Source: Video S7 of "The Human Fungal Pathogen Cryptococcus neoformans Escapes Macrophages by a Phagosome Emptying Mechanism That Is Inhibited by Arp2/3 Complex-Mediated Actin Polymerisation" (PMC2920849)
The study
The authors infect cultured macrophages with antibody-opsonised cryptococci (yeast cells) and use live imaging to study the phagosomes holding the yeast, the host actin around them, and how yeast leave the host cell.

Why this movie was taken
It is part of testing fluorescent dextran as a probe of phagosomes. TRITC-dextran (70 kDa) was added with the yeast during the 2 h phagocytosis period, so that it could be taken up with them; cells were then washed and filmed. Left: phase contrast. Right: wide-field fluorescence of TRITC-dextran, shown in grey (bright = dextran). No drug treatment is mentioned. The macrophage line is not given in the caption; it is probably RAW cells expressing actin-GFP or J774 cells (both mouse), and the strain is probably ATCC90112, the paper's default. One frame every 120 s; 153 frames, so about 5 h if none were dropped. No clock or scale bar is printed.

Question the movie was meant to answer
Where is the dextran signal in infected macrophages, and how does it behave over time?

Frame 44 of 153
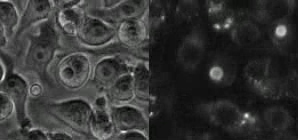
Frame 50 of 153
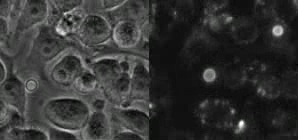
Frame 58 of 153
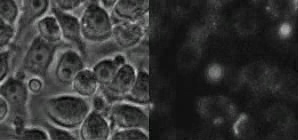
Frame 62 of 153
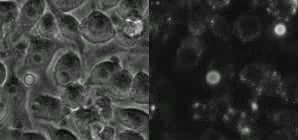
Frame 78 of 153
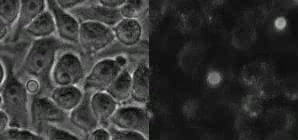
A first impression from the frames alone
The infected cell probably divides and one product keeps the phagosome while the other shows no detectable dextran. Seen: the rounded host at 44 is violently lobed at 48 and has two bodies by 50. The smaller body later settles as a smooth cell below its infected sister. The phagosome disc stays intact throughout, and no puncta are seen in the smaller cell. By contrast, the spread cell below centre splits at about 61 with puncta in both products. Inference: the intact phagosome could go to only one side, but ordinary labelled endosomes should be shared, so the host may already have had few of them, perhaps because they had fused with the phagosome. Dextran inheritance would then be all-or-none in infected cells. The phagosome membrane also withstood strong cortical contraction.

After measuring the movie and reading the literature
Infected macrophage divides; one daughter gets the yeast
In one clear case, a macrophage holding a yeast appears to split in two; one daughter keeps the dye-filled compartment with the yeast, and neither daughter shows clear dye spots elsewhere.

The tests that would settle this cannot be run: there is no chromatin or membrane label, no depth, and only one scorable division among two infected hosts. Two of my own measurements also went against a tidy account, and are given below.

The central macrophage, holding one yeast in a dextran-filled phagosome, very probably divides. It rounds for about twenty frames, blebs hard at 47-49 and is two bodies from frame 50. The smaller one calms, smooths and settles beside its infected sister.

The phagosome persists, with unchanged width. It is not wholly unaffected: its intensity falls 19% between frames 48 and 50, the largest such change in the window, and stays about 11% lower, while the second phagosome in the field does not change. A small leak, a change of height and loss of overlapping cell haze are all possible. So it was not emptied, but 'intact' is only partly tested.

The smaller daughter lacks clear dextran spots. Its score is about 4, against 13-24 in three punctate neighbours, and lies within background. Half a neighbour's spots would have been found in all 18 frames, 30% in only 10. There is faint diffuse signal.

Was dextran shared unequally? Apart from its phagosome, the infected sister scores lower still, in 18 of 18 frames. Sorting of endosomes toward the infected side is therefore not supported. The parent was already low in spots before division, though above its mirror control in 15 of 17 frames, so not empty.

Why it was low is untested. Fusion with the phagosome is possible: the parent's early haze fell faster than that of an uninfected neighbour. But focus shifted in those frames, and that neighbour later became dim too. No fusion is seen. 'All-or-none in infected cells' cannot rest on one event, and the second infected cell, whose possible daughter overlaps with spots, can neither support nor refute it.

The source paper uses the movie to show stable labelling. Its Figure S6B appears to print the field before and after the split, without comment. The core result is older: Luo and colleagues filmed macrophage-like cells dividing with Cryptococcus, with all yeast going to one daughter and a clean sister, linked to a single phagosome (PMC2535564). One yeast in one phagosome makes that unavoidable.

What remains new is small: in one division, dextran outside the phagosome was low in both products. Scoring daughters of infected and uninfected cells in three dimensions, with chromatin labelled, would decide the rest.

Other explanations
1. Endosomes had fused with the phagosome: about 20% as the main cause of the parent's low spots. For: the parent's haze falls faster than that of the adjacent uninfected cell (59 to 32 between frames 1 and 4; uninfected 71 to 54), and at frames 14-20 it is 28-30 against 44-48. Against: focus changes in those frames; the uninfected cell also falls to 28 by frame 44 and has a low score in frames 63-80 (5.4; daughter equal or higher in 6/18 frames). No fusion was seen. Correction: I first wrote that the haze fades in both together and that this cell never had spots; its early scores (37, 25, 16, 12) contradict that.

2. Unequal sorting of endosomes: about 5%. Sister and daughter are both low.

3. Dextran present but dim or out of focus: about 40% as a contributor. Faint diffuse signal is there, and up to about a third of a neighbour's content could be missed. Against: neighbours in the same frames are punctate; Figure S6B at 3:16 and 4:52 shows no clear spots there.

4. A neighbour emerging from below, or a detached bleb: about 8%. Against: it pinches from the flank after about 20 frames of rounding and later sits as a smooth cell.

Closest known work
PMC2535564 (Luo, Alvarez, Xia, Casadevall 2008; opened, passages). Same: time-lapse of dividing mouse macrophage-like cells with Cryptococcus; 'Outcome I' is all yeast to one daughter and a clean other daughter, called all-or-none, and is linked to a single phagosome. Differs: the passages read do not follow endosomal dextran. Left as new: only that non-phagosomal dextran was low in both products of one division.

PMC2920849 (source; opened): stable phagosomal dextran; division not discussed.

PMC8836802 (not opened; abstract start): unequal lysosome inheritance in human neural stem cells; no such inequality is shown here.

PMC5467175 (not opened; abstract start): directed endosome dispatch in fly precursor cells.

Title and abstract searches returned no paper on endosomal dextran in dividing infected macrophages; this is a weak negative.

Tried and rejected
Second infected host: rounds at about 22-53, blebs 54-60, with a bright blebbing body beside it at 61-70. Puncta overlie that body, which would contradict all-or-none if they are its own; a punctate neighbour was already there, so they cannot be assigned.

Lower spread cell as a clean uninfected control: not secure.

Frame-wise P values: rejected as pseudoreplication. 'No step in the disc' and 'uninfected neighbour without spots from the start': both rejected by a check. Content in the clean daughter late in S8 could not be identified.

